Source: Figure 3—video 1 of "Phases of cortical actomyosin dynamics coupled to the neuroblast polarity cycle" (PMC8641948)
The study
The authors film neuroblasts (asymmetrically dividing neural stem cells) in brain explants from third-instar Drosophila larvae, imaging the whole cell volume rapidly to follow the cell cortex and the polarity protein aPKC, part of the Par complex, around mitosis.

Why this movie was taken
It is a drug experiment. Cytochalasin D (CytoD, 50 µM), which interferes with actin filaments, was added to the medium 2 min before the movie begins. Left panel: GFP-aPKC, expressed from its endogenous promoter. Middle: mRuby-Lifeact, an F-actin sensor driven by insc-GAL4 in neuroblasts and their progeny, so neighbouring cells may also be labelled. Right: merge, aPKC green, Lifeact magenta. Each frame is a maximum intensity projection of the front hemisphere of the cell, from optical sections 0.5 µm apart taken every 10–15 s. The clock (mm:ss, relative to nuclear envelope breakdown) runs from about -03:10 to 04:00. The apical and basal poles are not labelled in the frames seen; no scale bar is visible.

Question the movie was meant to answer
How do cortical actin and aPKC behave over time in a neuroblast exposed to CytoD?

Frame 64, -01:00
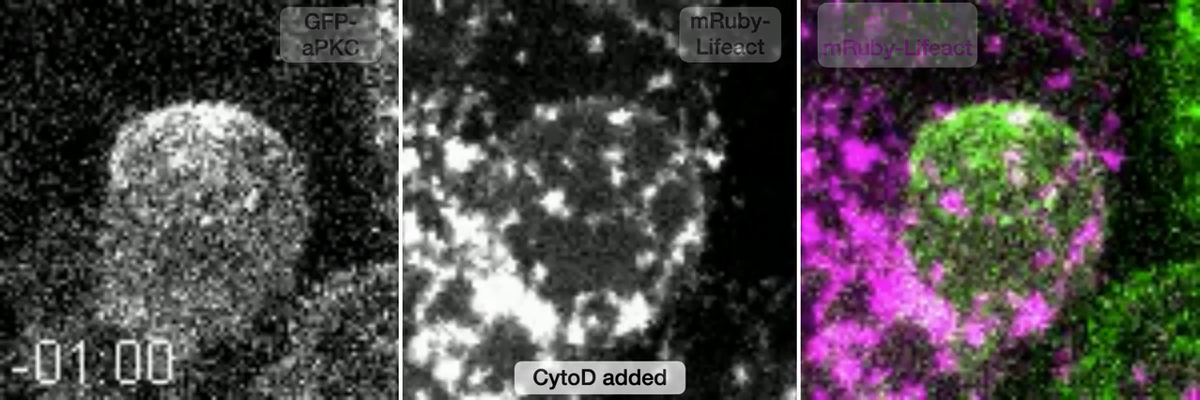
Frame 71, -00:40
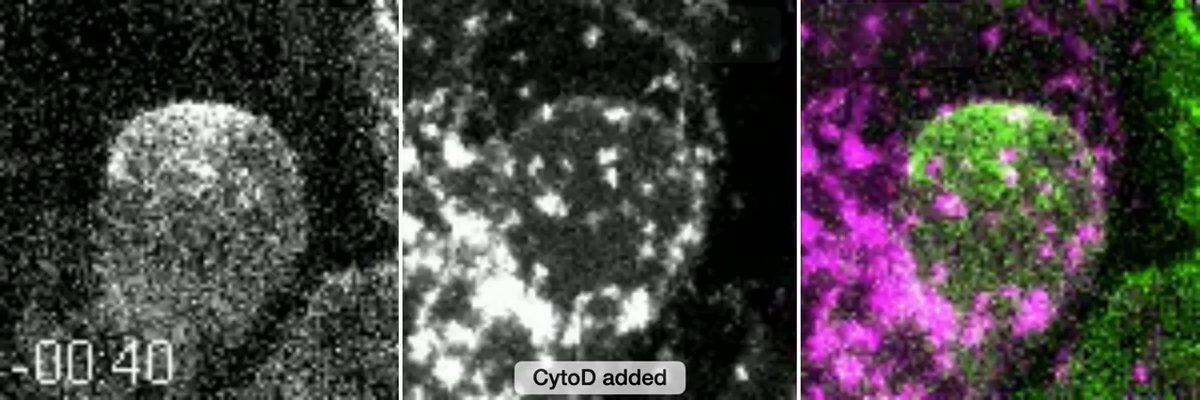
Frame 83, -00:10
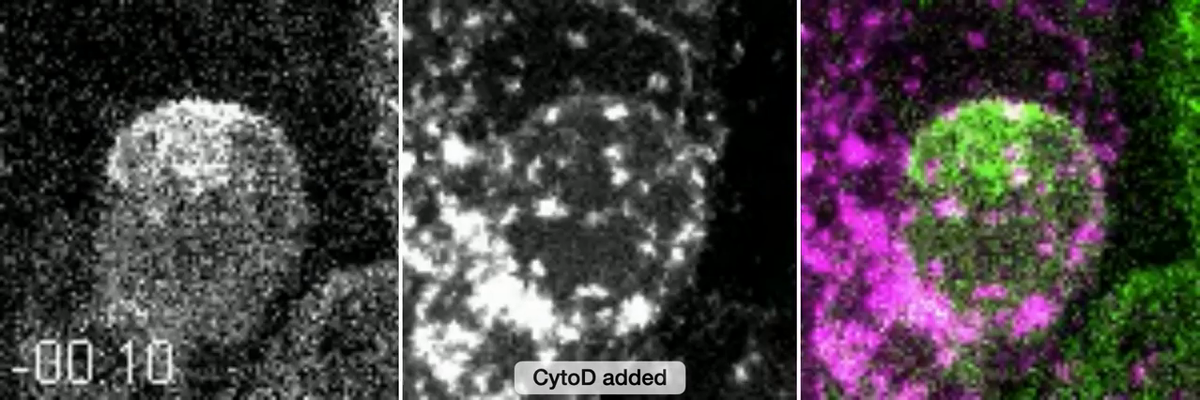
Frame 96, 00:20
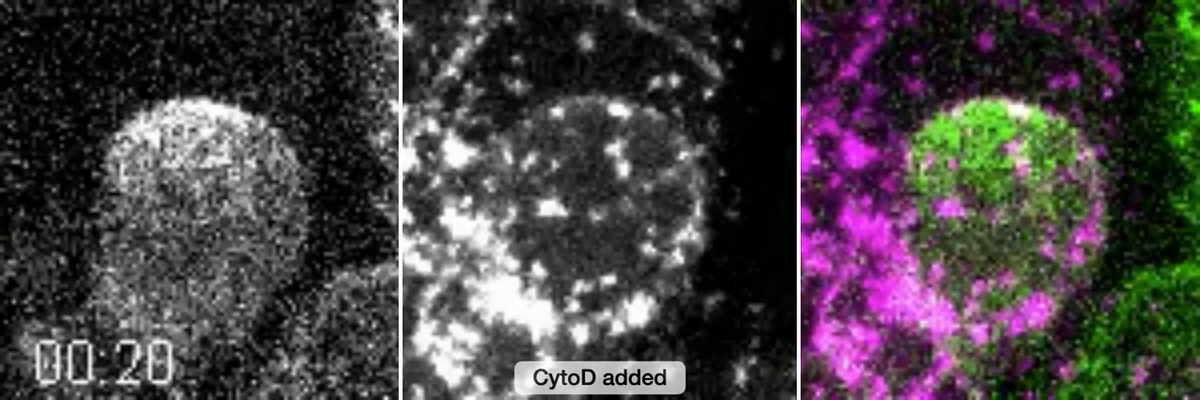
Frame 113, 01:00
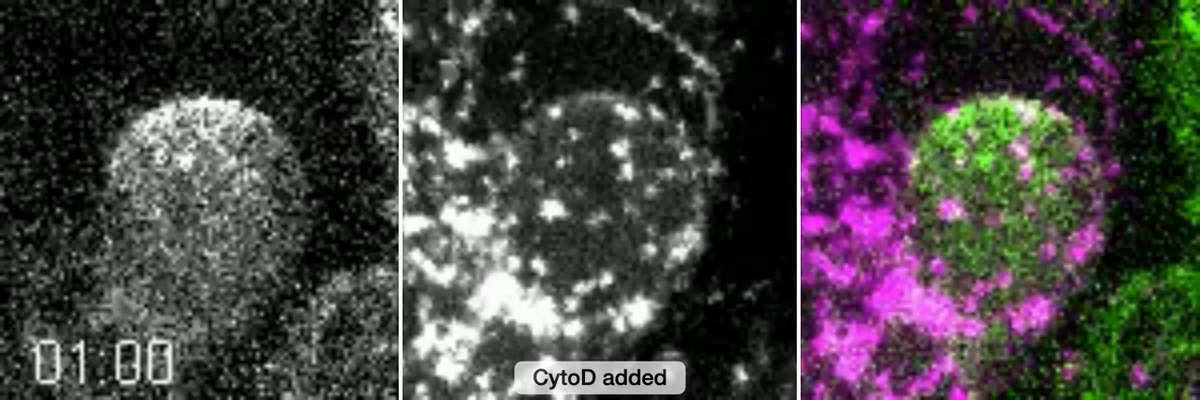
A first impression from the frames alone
A thin continuous Lifeact rim becomes clearer under the drug and coincides with the retained aPKC. Frames show: the rim is faint at the start, easier to trace around nuclear envelope breakdown, and runs over the apex and one flank by 03:10 to 04:00, where aPKC is also strongest. Established: CytoD blocks barbed-end growth but does not remove all filaments. Inference: a drug-tolerant or newly assembled mitotic cortex could anchor aPKC without generating flow. Edge-on viewing, membrane-adjacent cytoplasmic Lifeact or a neighbour's edge could also yield a rim.

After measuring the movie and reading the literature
Actin rim at apex sharpens despite cytochalasin
In the one filmed fly neural stem cell, treated with an actin-disrupting drug, the thin actin outline over the cell's apex still becomes about 1.5 times brighter relative to the cell interior as division begins, but only 3 of 10 other drug-treated cells rise as clearly, and the outline does not closely follow the polarity protein aPKC.

When a fly neuroblast enters mitosis, actin flows carry aPKC into an apical cap. CytoD stops the flow. The first reader saw a thin Lifeact outline sharpen over the apex and one flank, where aPKC stays, and suggested a drug-tolerant or new cortex that anchors aPKC.

Some needed tests cannot be made: there is no membrane marker or single section under CytoD, and drug time and mitotic time run together. One test went against a general claim. Measured alike, 4 of 11 CytoD cells gained apical rim by more than the drift seen in latrunculin cells; that is 3 of 10 beyond the main cell, one of them with a labelled neighbour over its apex. Three rose slightly, one was flat and three fell. A second method gave about 9 of 11 rising, so the answer depends on edge tracing where neighbours crowd the apex. After NEB, none of five cells gained rim overall.

In the main cell the apical rise is real: rim over cytoplasm went from 1.47 to about 2.3 over 44 time points, then levelled off, with cytoplasm and outside signal nearly steady. Its flank did the reverse, 2.52 to 1.89, a pattern other cells share only in part. The outline overlaps aPKC at the apex but does not share its pattern, even after correcting an apparent channel offset.

The likeliest reading is ordinary. The paper shows untreated neuroblasts enriching apical actin from just before NEB and evening out their cortex. CytoD was chosen because it leaves cortical structure, and Fig. 3A and A' show this movie's apical actin line. Part of that enrichment may go on without flow. An apex bulging outward could add to the effect; a steady aPKC edge, and one cell whose rim rose while its edge moved inward, argue against geometry alone. The cause is untested.

Anchoring needs narrowing. No latrunculin cell of five showed a clear Lifeact rim, yet four kept an aPKC edge over the apex at 1.3-2.0 times interior. A visible rim is therefore not needed for aPKC to be on the membrane. Slower spread with retained actin is the paper's own conclusion, and earlier papers agree that actin loss lets aPKC spread.

What remains is small: in this cell, and a few others, the apical rim strengthened with flow stopped. A membrane marker in single sections, and drug added at different times before NEB, would separate the rivals.

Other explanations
1. Geometry: the apex bulges (Lifeact edge radius 105 to 118 px), so more membrane is seen edge-on. For: same timing in the main cell. Against: aPKC edge constant while Lifeact/aPKC rises, though aPKC is not a neutral marker; in Larva 4 NB2 the rim rises while the edge moves inward, 37.1 to 35.2 px (one cell). About 25%.
2. Neighbour or glial actin against the apex. For: a labelled outline surrounds the cell above and apposed membranes cannot be resolved. Against: outside signal flat; Larva 6 NB1 rises 1.13 to 1.47 facing a dark background (out/in 0.27; one cell). About 10%.
3. Probe near the membrane, noise or display scaling. For: LatA readings also drift up, 0.03-0.13 in 4 of 5 cells. Against: the main-cell rise is larger and LatA lacks a clear rim. About 10%.
4. Growing drug effect rather than cell cycle: confounded here, not separable; overlaps with the best reading.

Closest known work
Nearest: PMC8641948 (source, opened): retained cortical actin under CytoD, better aPKC maintenance, and untreated apical enrichment near NEB. Left as new: only that the apical rim still strengthened in the main cell with flow stopped, and less consistently in others.
PMC6524966 (opened): in LatA aPKC reaches the apex, then spreads basally and does not coalesce; the passages returned had no CytoD.
PMC5783611 (opened): LatA after NEB spreads Baz and aPKC around the periphery.
PMC8174105 (opened): diffuse aPKC needs actin; patches at membrane domains survive LatA.
PMC10331462 (opened): apical SCAR/Arp2/3-dependent actin-rich protrusions in metaphase neuroblasts; a possible source of apical Lifeact.
PMC4359025 (opened): mitotic switch to a Diaphanous-dependent, fairly isotropic cortex in fly epithelium; different cell, different question.

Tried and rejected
My first claim, that 5 of 5 readable CytoD cells rise, rested on cells chosen by eye and ignored that 2 of the 5 (rises 0.09 and 0.14) lie within or at the LatA drift of up to 0.13. Measuring all 11 gave 4 of 11. The flank fall as a general rule: rejected. Tight aPKC match: rejected with and without offset correction. Video 2 automatic table: centring poor, not used. Untreated fig2-video1: mixed, large edge scatter, 60 s sampling, not used as a control for timing. GFP-traced edge for flanks: misaligned by the channel offset.

